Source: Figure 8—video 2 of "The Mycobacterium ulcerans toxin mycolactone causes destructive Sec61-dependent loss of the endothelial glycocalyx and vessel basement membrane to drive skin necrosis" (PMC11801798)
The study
The authors expose primary human endothelial cells to mycolactone, a toxin that acts on the Sec61 translocon, and examine cell shape, attachment, migration, permeability and matrix proteins. In this part they test whether coating the culture surface with different laminins alters the cells' response.

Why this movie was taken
It is the toxin-treated condition without laminin coating, in a set that also includes a DMSO solvent control and toxin-treated cells on laminin-511, -411 or -111. A scratch was made in a monolayer of HUVECs (human umbilical vein endothelial cells), which were then exposed to 10 ng/mL mycolactone. Single panel, label-free greyscale transmitted-light imaging in a zenCELL Owl incubator microscope; no fluorescent markers. One image every 15 min for about 23 h; the printed clock runs from 00min to 23h:15min, and each time point is repeated over many file frames. The ruler at lower left is marked in µm, from 0 to 600. At the start, cells are on the left and the cell-free scratch area is on the right.

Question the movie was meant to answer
How do the cells at and behind the scratch edge move, and does their shape or attachment change, over about a day with mycolactone?

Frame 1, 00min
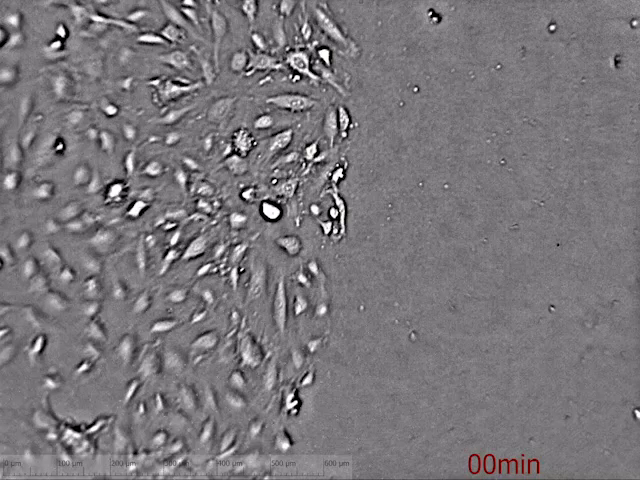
These endothelial cells normally form a one-cell-thick vessel lining: VE-cadherin junctions join neighbours, and integrins anchor each cell to a basement membrane rich in laminins, which the cells largely make themselves. A scratch removes neighbours on one side, and healthy HUVECs typically answer by extending lamellipodia and moving into the space as a connected sheet. That migration needs a steady supply of newly made adhesion receptors and matrix. Mycolactone blocks Sec61, the channel through which most secreted and many membrane proteins enter the ER, so existing proteins should run down as they turn over. With no laminin coating, the cells depend on what they and the serum have already deposited.

At time zero the sheet is still largely attached. Most cells are spread so thinly that their borders barely show and mainly the thicker nuclear region stands out, while some near the edge are spindle-shaped. The wound margin is fairly straight, with no broad lamellipodia yet, and the scratched surface carries only debris. A few cells along the margin and within the sheet are rounded and highly refractile, some with ragged outlines; these are probably scratch-damaged, dying or perhaps dividing. Toxin-driven protein loss is unlikely to explain them this early.

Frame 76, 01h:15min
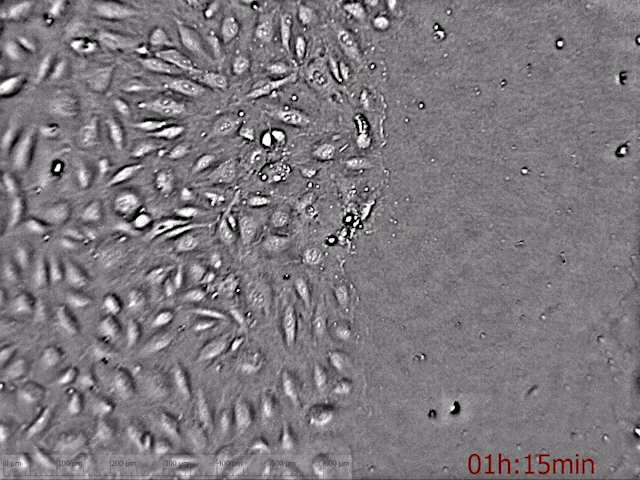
The endothelial sheet is starting a normal-looking wound response. Along most of the margin, cells have pushed thin lamellae past their nuclei, and the edge has moved a few tens of µm into the gap, beyond the small drift of the field. By 15 to 30 min many of the jagged, contracted cells near the margin have flattened into smooth ovals with visible nuclei, so much of the early raggedness was probably reversible scratch or handling stress. A refractile cluster at the margin has not recovered and is breaking into granules, probably dying cells.

Behind the edge, one cell rounds up by 1 h and appears as two adjoining bright bodies at 1 h 15 min, suggesting division.

Actin-driven protrusion can use integrins and junction proteins already at the surface, plus matrix already deposited. Sec61 blockade would therefore have little visible effect until those pools turn over. The cells remain spread and mostly together, with no general loss of attachment.

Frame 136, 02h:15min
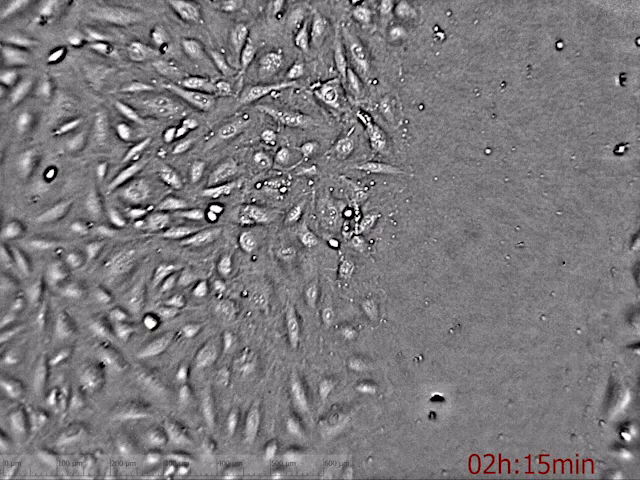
The sheet is still closing the wound, and its adhesion machinery still works. With fixed debris as reference, nuclei along the lower margin have moved roughly 10-50 µm into the gap in an hour, so cell bodies are now following the lamellae. One leader near the middle of the margin has stretched into a spindle pointing into the gap. Spread cells have also entered from the far side, so the opposing sheet is probably advancing too.

Several bright, rounded cells behind the edge are dividing rather than detaching: they round up, become paired bodies within 15-30 min, and some pairs have already flattened. The suspected daughters from the last note now appear to be two ordinary ovals, supporting division. One cell rounded at 2 h has not yet resolved.

Respreading needs working integrins and matrix, so existing pools probably still suffice despite Sec61 blockade. The granular cluster persists at the margin, while neighbours remain attached. Between 1 and 2 h the near margin advanced about 40-50 µm, against about 70-80 µm for one margin of the companion DMSO well. So early, that gap probably reflects different scratch edges, the control's having folded back, more than lost protein.

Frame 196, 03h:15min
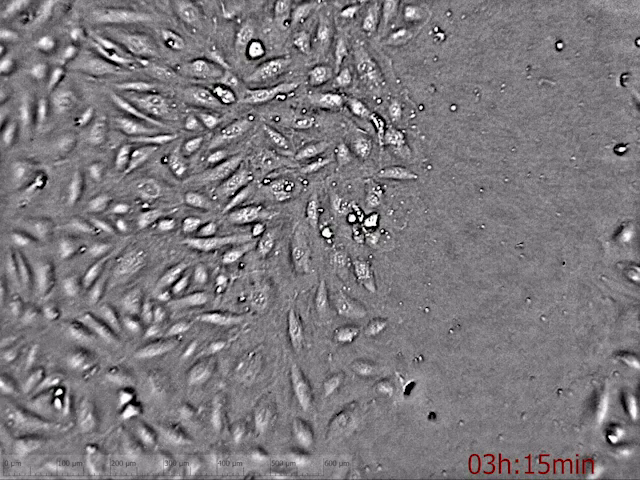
The endothelial cells are still crawling, dividing and respreading, so their working stock of adhesion proteins has probably not yet run low. Against fixed debris, the mid-margin leader's nucleus has advanced about 35 µm in an hour, and some lower-margin cells have moved 10-35 µm. More spread cells have entered from the far side, confirming that the opposing sheet is advancing. A debris particle slid roughly 50 µm toward the lower margin while its neighbour stayed put; a leading cell has probably caught it on a thin lamella and drawn it back by retrograde actin flow.

Divisions continue. The cell still round at 2 h 15 min split by 2 h 30 min, and its daughters were flattening by 2 h 45 min. A margin cell rounded and elongated, then flattened by 3 h, probably another division. Two cells deeper in the sheet rounded by 3 h and are now paired. The granular cluster persists, but neighbouring cells remain spread, showing no general detachment.

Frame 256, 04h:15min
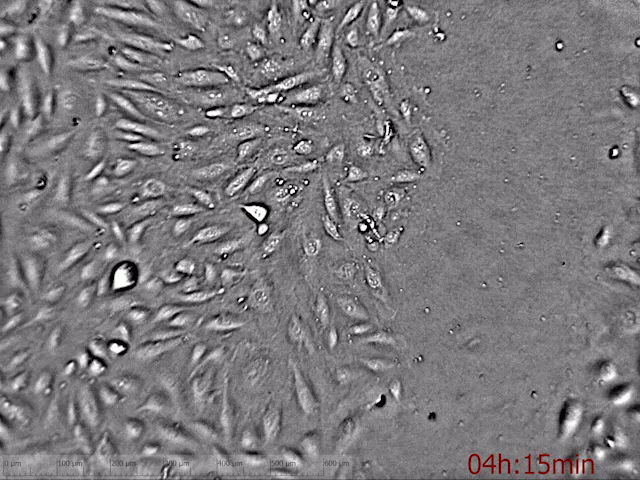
The endothelial sheet keeps closing the wound from both sides, with no sign yet that adhesion is failing. Against fixed debris, one upper-margin cell has advanced about 45 µm and become a long oval at the front, while several lower-margin cells have moved roughly 20-30 µm. Some opposing cells have come about 40-60 µm into the gap. The caught debris particle has travelled another 50 µm or so back toward the sheet, supporting retrograde transport on a leading cell.

Mitosis also continues. The two deeper pairs flattened within 15 min. A lower-margin cell contracted, became a pair by 3 h 45 min and had flattened by 4 h; another behind it rounded, split by 4 h and is already separating. Newly rounded cells remain unresolved, including a tapered one beside a small round body, so division and early detachment cannot yet be distinguished there.

The granular cluster has become smaller and less refractile, probably as dying cells disintegrate or disperse. Rapid respreading suggests that pre-existing integrins and matrix still suffice despite Sec61 blockade.

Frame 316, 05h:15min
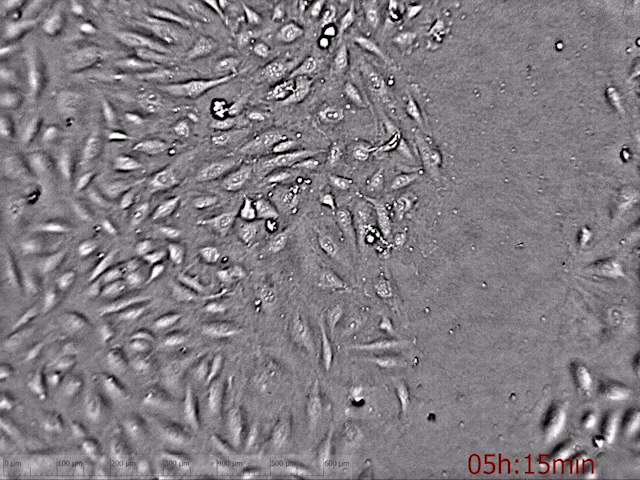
The endothelial cells are still dividing, respreading and crawling into the wound, so their existing adhesion proteins probably still suffice despite Sec61 blockade. The tapered cell left unresolved at 4 h 15 min rounded fully, became a pair by 5 h and has begun to flatten, so it was dividing rather than detaching; the small body beside it remains unexplained.

The unusually large round cell deeper in the sheet stayed round until at least 4 h 45 min, showed three or four lobes at 5 h, and is now a cluster of flattened cells. This is probably multipolar division of a polyploid cell, although two neighbours dividing together could look similar.

Against fixed debris, the upper-margin leader advanced about 20 µm and several opposing cells about 25-40 µm. One opposing cell has a broad, ribbed lamella. The caught particle moved another 45 µm or so toward the near sheet, while another moved toward the opposing cells, probably by the same retrograde transport.

A newly lobed, dark-rimmed cell behind the margin could be dividing or blebbing and dying.

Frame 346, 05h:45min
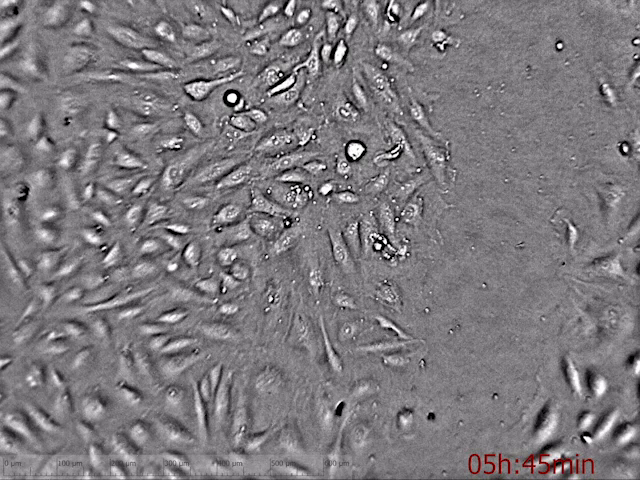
The endothelial cells are still turning over their attachments quickly, rounding, respreading and crawling, so adhesion has not visibly failed. The paired bodies high in the sheet have settled into adjoining ovals, as daughters do after mitosis, and the cluster left by the probable multipolar division has flattened further. Another cell behind the upper margin has rounded within the last 15 minutes, probably to divide.

The lobed cell left open at 05h:15min became a single smooth, refractile sphere by 5 h 30 min, shifted about 30 µm, and has not yet split or respread. A smooth sphere is what a mitotic cell becomes as its cortex tightens, and blebbing can accompany the rounding, so entry into division is the likelier reading; a dying, loosely attached cell remains possible until it splits or respreads.

An opposing cell opened a curved lamella and moved about 25 µm into the gap, while the caught particle travelled another 35 µm or so over the near sheet. Deeper cells include a fan of slender spindles, but this is too local to call a toxin effect.

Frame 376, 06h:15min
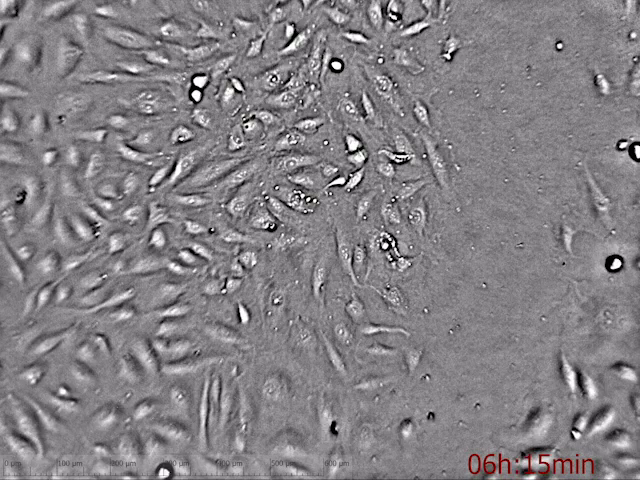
The endothelial cells are still completing mitosis and rebuilding their attachments, so rounding here is mostly reversible and the existing adhesion proteins probably still suffice. Both conspicuous spheres of 05h:45min have now divided: the deeper one was lobed at 06h and is now two small flattening cells, while the one nearer the margin stayed round at 06h and is now a bright pair. A teardrop-shaped neighbour pulled in by 06h and is already a pair, with its long process gone.

New round cells keep appearing. A contracted cell near the top of the sheet was a sphere by 06h, and a spread opposing cell rounded up within the last 15 minutes; mitosis is likely, but detachment remains possible until they split or respread.

The near margin has barely advanced, while an opposing cell has drawn its broad lamella into a spindle, shifting roughly 25 µm into the gap. Such narrowing is normal in crawling cells and is not yet evidence of toxin action.

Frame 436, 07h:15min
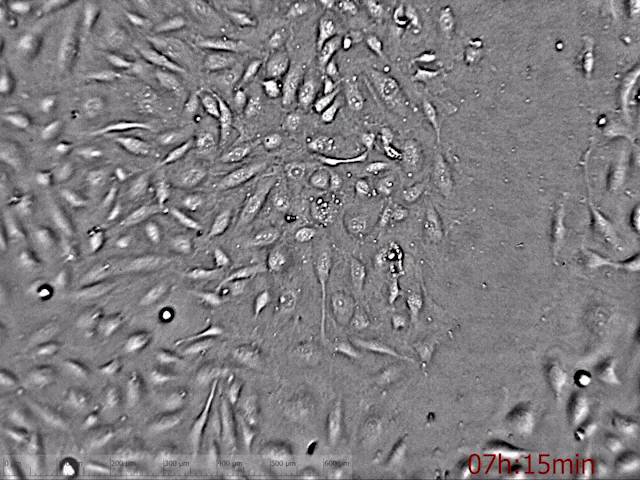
The endothelial cells are still dividing and reattaching, but more of them now trail long, thin processes. The paired cells seen at 06h:15min have flattened, and the rounded opposing cell divided by 06h:45min and is spreading again, so it was not detaching. Two more cells high in the sheet had rounded by 06h:45min, were pairs by 07h and are already flattening. Three newly rounded cells, two deep in the sheet and one opposing, remain unresolved.

The near margin has advanced little, while one opposing cell moved about 20 µm into the gap. At the upper margin, a cell stretched to roughly 90 µm, then shortened by 07h:15min without a net advance, so protrusion did not become lasting movement there. A cell behind the middle margin keeps a thread-like process over 100 µm long, and a daughter of one earlier pair may have become a curved spindle.

Slow rear release or crowding could explain these shapes, but the margin is also lagging: it gained about 15-22 µm between 6 and 7 h, against about 55-60 µm for one margin of the companion DMSO well. Early loss of adhesion proteins is therefore plausible. In dermal endothelial cells given the same dose, elongation and lower VE-cadherin were already apparent at 8 h [PMC8846541].

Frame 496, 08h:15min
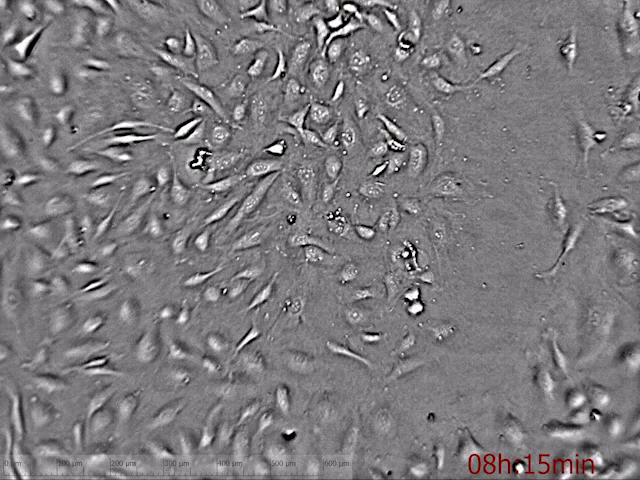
The endothelial cells can still complete mitosis, regain their attachments and release trailing processes, but one cell behind the margin has now probably died. The three round cells left open at 07h:15min have all divided: the opposing cell was lobed by 07h:30min and is two ovals, and the slower of the two deep cells stayed round until 07h:45min, then split. A cell beside the granular margin cluster rounded by 07h:45min and is now a bright pair.

Deeper in the sheet, a cell became blebbed and refractile by 07h:45min and has since crumpled into a dark-edged cluster without splitting, probably apoptosis. One death cannot be attributed to mycolactone.

The thread over 100 µm long has been withdrawn, which weakens the idea of failed rear release. An upper-margin cell now lies as a spindle ahead of its neighbours, and an opposing spindle has entered the gap, while most of the near margin barely moved. Movement looks increasingly individual, possibly from weaker junctions, though normal leader-cell behaviour could explain it.

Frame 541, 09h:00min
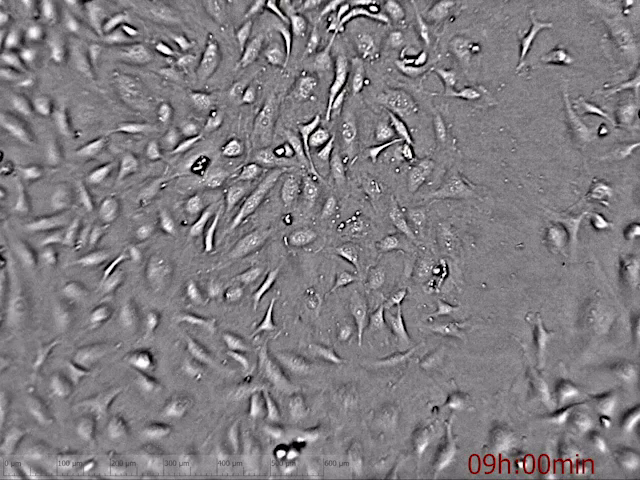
The endothelial cells can still dismantle and rebuild their attachments quickly, so the adhesion proteins needed for mitosis and respreading have probably not yet run low. The bright pair by the margin had flattened by 08h:30min. Three contracted cells deeper in the sheet were round by then and paired by 08h:45min; two of these pairs have already spread again, while the third is only partly flat. A lower cell, round at 08h:30min beside the dark particle carried back over the sheet, is now a pair, so it is dividing too. The earlier crumpled cell remains a compact, unsplit remnant, supporting apoptosis.

The leading upper-margin spindle has left its neighbours, travelling about 60 µm into the gap and coming close to an opposing cell. The granular remnants have shifted roughly 50-60 µm gapward, probably carried by a moving margin cell. Several lower-margin cells now look narrower and more angular.

The wound is falling behind: the margins of the companion DMSO well have nearly met by now, whereas well over 100 µm of gap remains open here. Mycolactone may be weakening junctions or spreading, although solitary leaders and post-mitotic shapes could contribute without it, and each condition is one well.

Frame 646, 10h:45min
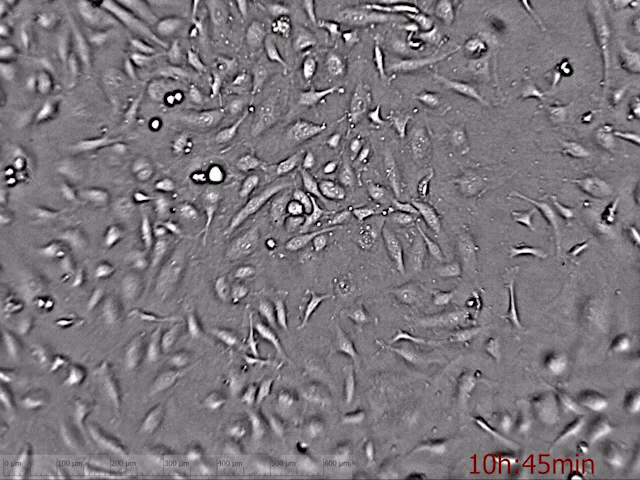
The endothelial sheet is loosening from within while its cells still divide: space between cell bodies deep in the sheet has widened, and textured cell cover there has fallen from about 95% at 4 h to roughly 80-85%. In the companion DMSO well the margins meet at about 9-10 h and cover does not fall, so the open gap and thinning sheet here fit a toxin effect, although each condition is one well.

Recovery after mitosis is still mostly prompt. One deep cell was a sphere at 09h:15min, split by 09h:45min and had flattened into narrow daughters by 10h. An opposing cell also divided by 09h:45min, leaving small, angular cells in the gap instead of broad ovals. Another pair, separated by 10h:15min, still has refractile bodies at 10h:45min, and a deeper pair has only just formed. A large sphere beside the old crumpled remnant is unresolved.

Opposing cells increasingly enter the gap singly; one slender cell advanced roughly 80 µm. The near margin stays uneven, although its granular remnants moved steadily gapward, probably carried by a crawling cell.

If Sec61 blockade is depleting integrins, junction proteins or newly made laminin, narrower daughters, looser packing and solitary movement would follow. General detachment is still absent.

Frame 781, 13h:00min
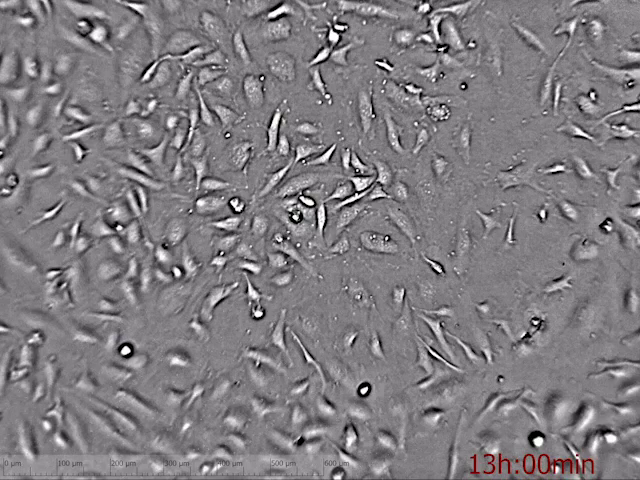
The endothelial cells are losing their broad, sheet-like arrangement, though most stay attached and many still divide. Since 10h:45min more cells, deep and near the wound, have become narrow, angular or spindle-shaped with open space between them. A bundle of slender cells now points from the lower near margin into the gap, and many opposing cells are small, tapered and solitary. The granular remnants have moved about 120 µm gapward, probably still carried by a crawling cell, yet the gap remains open.

Rounding is still mostly mitotic: a deep sphere at 11h:30min was a pair by 11h:45min and had flattened by 12h:15min. Beside the granular remnants, two more spheres divided, paired by 11h:45min and 12h:15min, and each pair lost its roundness within 15 min, so respreading can still be fast. Another pair, split by 12h:30min, is only partly respread. A process well over 100 µm long was withdrawn by 12h:15min, so rear release still works. One lobed remnant never respread, suggesting death; three new spheres are unresolved.

Because the narrowing is widespread, post-mitotic shape alone explains it less well. The companion DMSO well at this hour is a closed sheet of mostly broad cells, so a toxin effect is likely, with falling integrin, junction and laminin supply under Sec61 blockade a plausible route.

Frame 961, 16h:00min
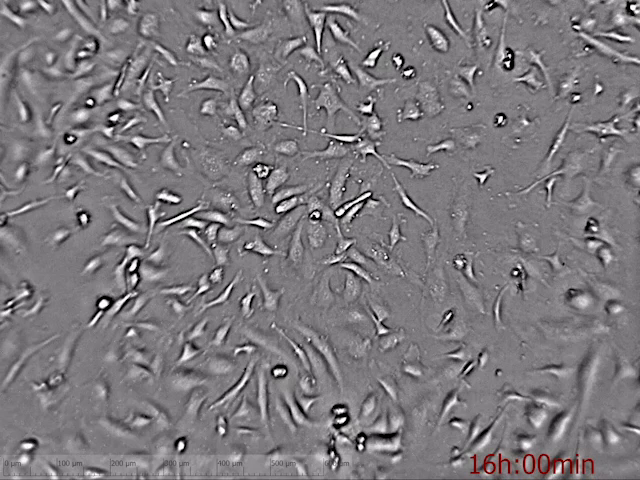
The endothelial cells are now behaving largely as separate, elongated crawlers, and recovery after rounding is less reliable. By 16h the near margin is no longer a clear front: the slender bundle at its lower part has dispersed, and thin spindles, small star-shaped cells and long crossing processes lie among bare patches. Cells dot the gap singly without closing it.

Division still works. One lower sphere at 13h was a pair by 13h:30min and no longer round by 14h. But another lower sphere, round at 13h:45min, had split by 14h:15min and is still a refractile pair at 16h, whereas earlier daughters often flattened within 15-30 min. A nearby round, sometimes lobed body has shifted roughly 170 µm over the sheet since 13h:45min without respreading, so it is probably poorly attached or lying on top; dying cells could look similar.

Depletion of junction proteins, integrins and newly made laminin under Sec61 blockade would explain weak cohesion and respreading together, though these images cannot show protein loss. Most cells remain attached. The companion DMSO well stays a continuous sheet over these hours, so ordinary ageing of the culture does not explain the scattering.

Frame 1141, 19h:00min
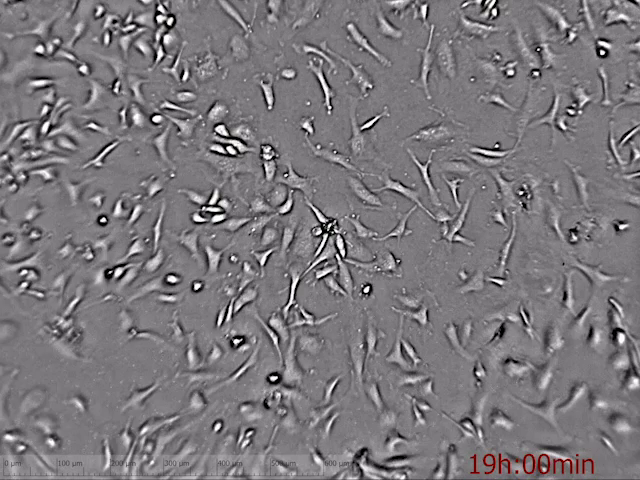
The endothelial cells now seem better at pulling in than spreading out, so the former sheet is becoming a loose population of narrow cells. By 19h many deep cells are small, thick and refractile, and bare substrate separates them. The gap holds spindles and star-shaped cells from both sides, without a rejoined layer. Their shapes still change within half an hour, so the actin machinery and some attachments remain active.

New here is clustering: slender cells in mid-field converged from about 17h and had packed into a bright bundle by 17h:15min, and by 19h form a knot with long cells radiating from it. Two stacks have formed deeper in the sheet, one lasting over an hour. Contractility outweighing weakened matrix anchorage could pile cells up this way, though crowding or contact around dying cells might too.

Some rounding now lasts far longer than mitosis: the body that drifted over the lower sheet before 16h stays round for all three hours, so it has not respread since at least 13h:45min. Integrin and laminin depletion under Sec61 blockade fits, but is not shown directly. Wholesale detachment has not occurred.

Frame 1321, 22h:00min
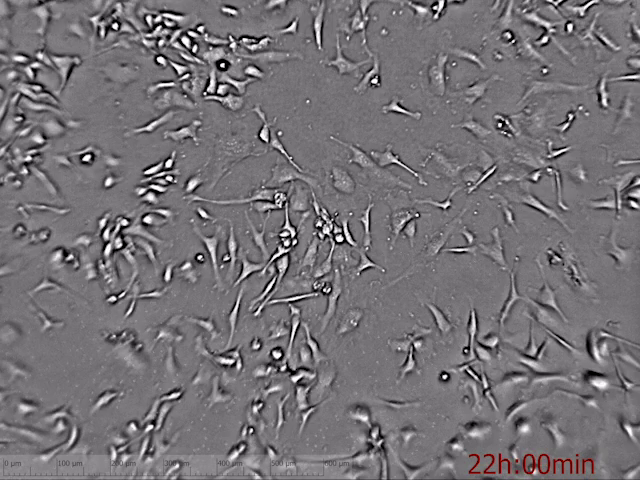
The endothelial cells are sorting into clumps and separate crawlers, so bare substrate is spreading through the former sheet as well as the unclosed gap. The two deeper stacks from 19h had loosened or rearranged by about 20h. By 20h:30min to 21h slender cells had gathered into a new chain-like bundle, which is two tight clusters by 22h. Higher in the sheet another group has enlarged, while the mid-field knot persists.

Because clumps form and dissolve within an hour or so, these are living, contractile cells that still stick to one another. In dermal endothelial cells VE-cadherin is severely reduced after 24 h of this dose [PMC8846541], so residual or other contacts may be holding them. Weakened matrix anchorage would let such contacts and contractility win, as Sec61-dependent loss of integrins and laminin could cause, but this is inferred.

Some reversible rounding continues. A spread cell in the former gap was a sphere at 21h and a pair by 21h:15min, still refractile at 21h:45min; by 22h the daughters have respread as a spindle and a small curved cell, so respreading took 30-45 min. A deep sphere at 21h was also a pair by 21h:30min. A few flat, spread cells remain, so the response is uneven, and there is still no mass detachment.

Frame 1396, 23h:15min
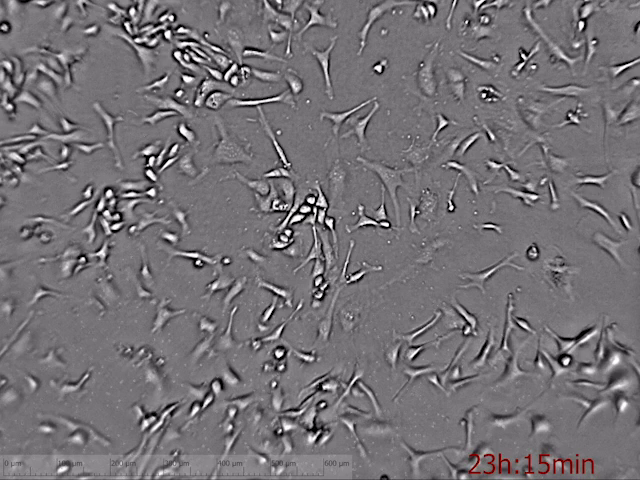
The endothelial cells end the day as contractile, motile individuals and shifting clumps, with the wound still open and no continuous sheet on either side. The two mid-field groups drew together into a stack of parallel slender cells by 22h:45min, then a tighter refractile clump by 23h:15min, with clearer substrate around it. The deeper tight clusters loosened and regrouped, while cells higher in the sheet aligned into a stream. Such remodelling suggests that some cell-cell contacts and actomyosin still work, but tension outweighs spreading.

Attachment is uneven rather than lost. In the former gap, a sphere at 22h:15min was replaced by a flat cell at the same spot by 22h:30min, which then stretched into a branched spindle, probably one cell respreading. The round body in the lower sheet, by contrast, has not respread since at least 13h:45min.

Declining integrins and laminins under Sec61 blockade could explain this delayed loss of spreading and sheet cohesion. The companion DMSO well ends as a continuous sheet over its closed wound, so the toxin is the likely cause. Each toxin-treated well on laminin-511, -411 or -111 also ends with narrow cells, clumps and bare patches, so coating does not fully prevent the late change.

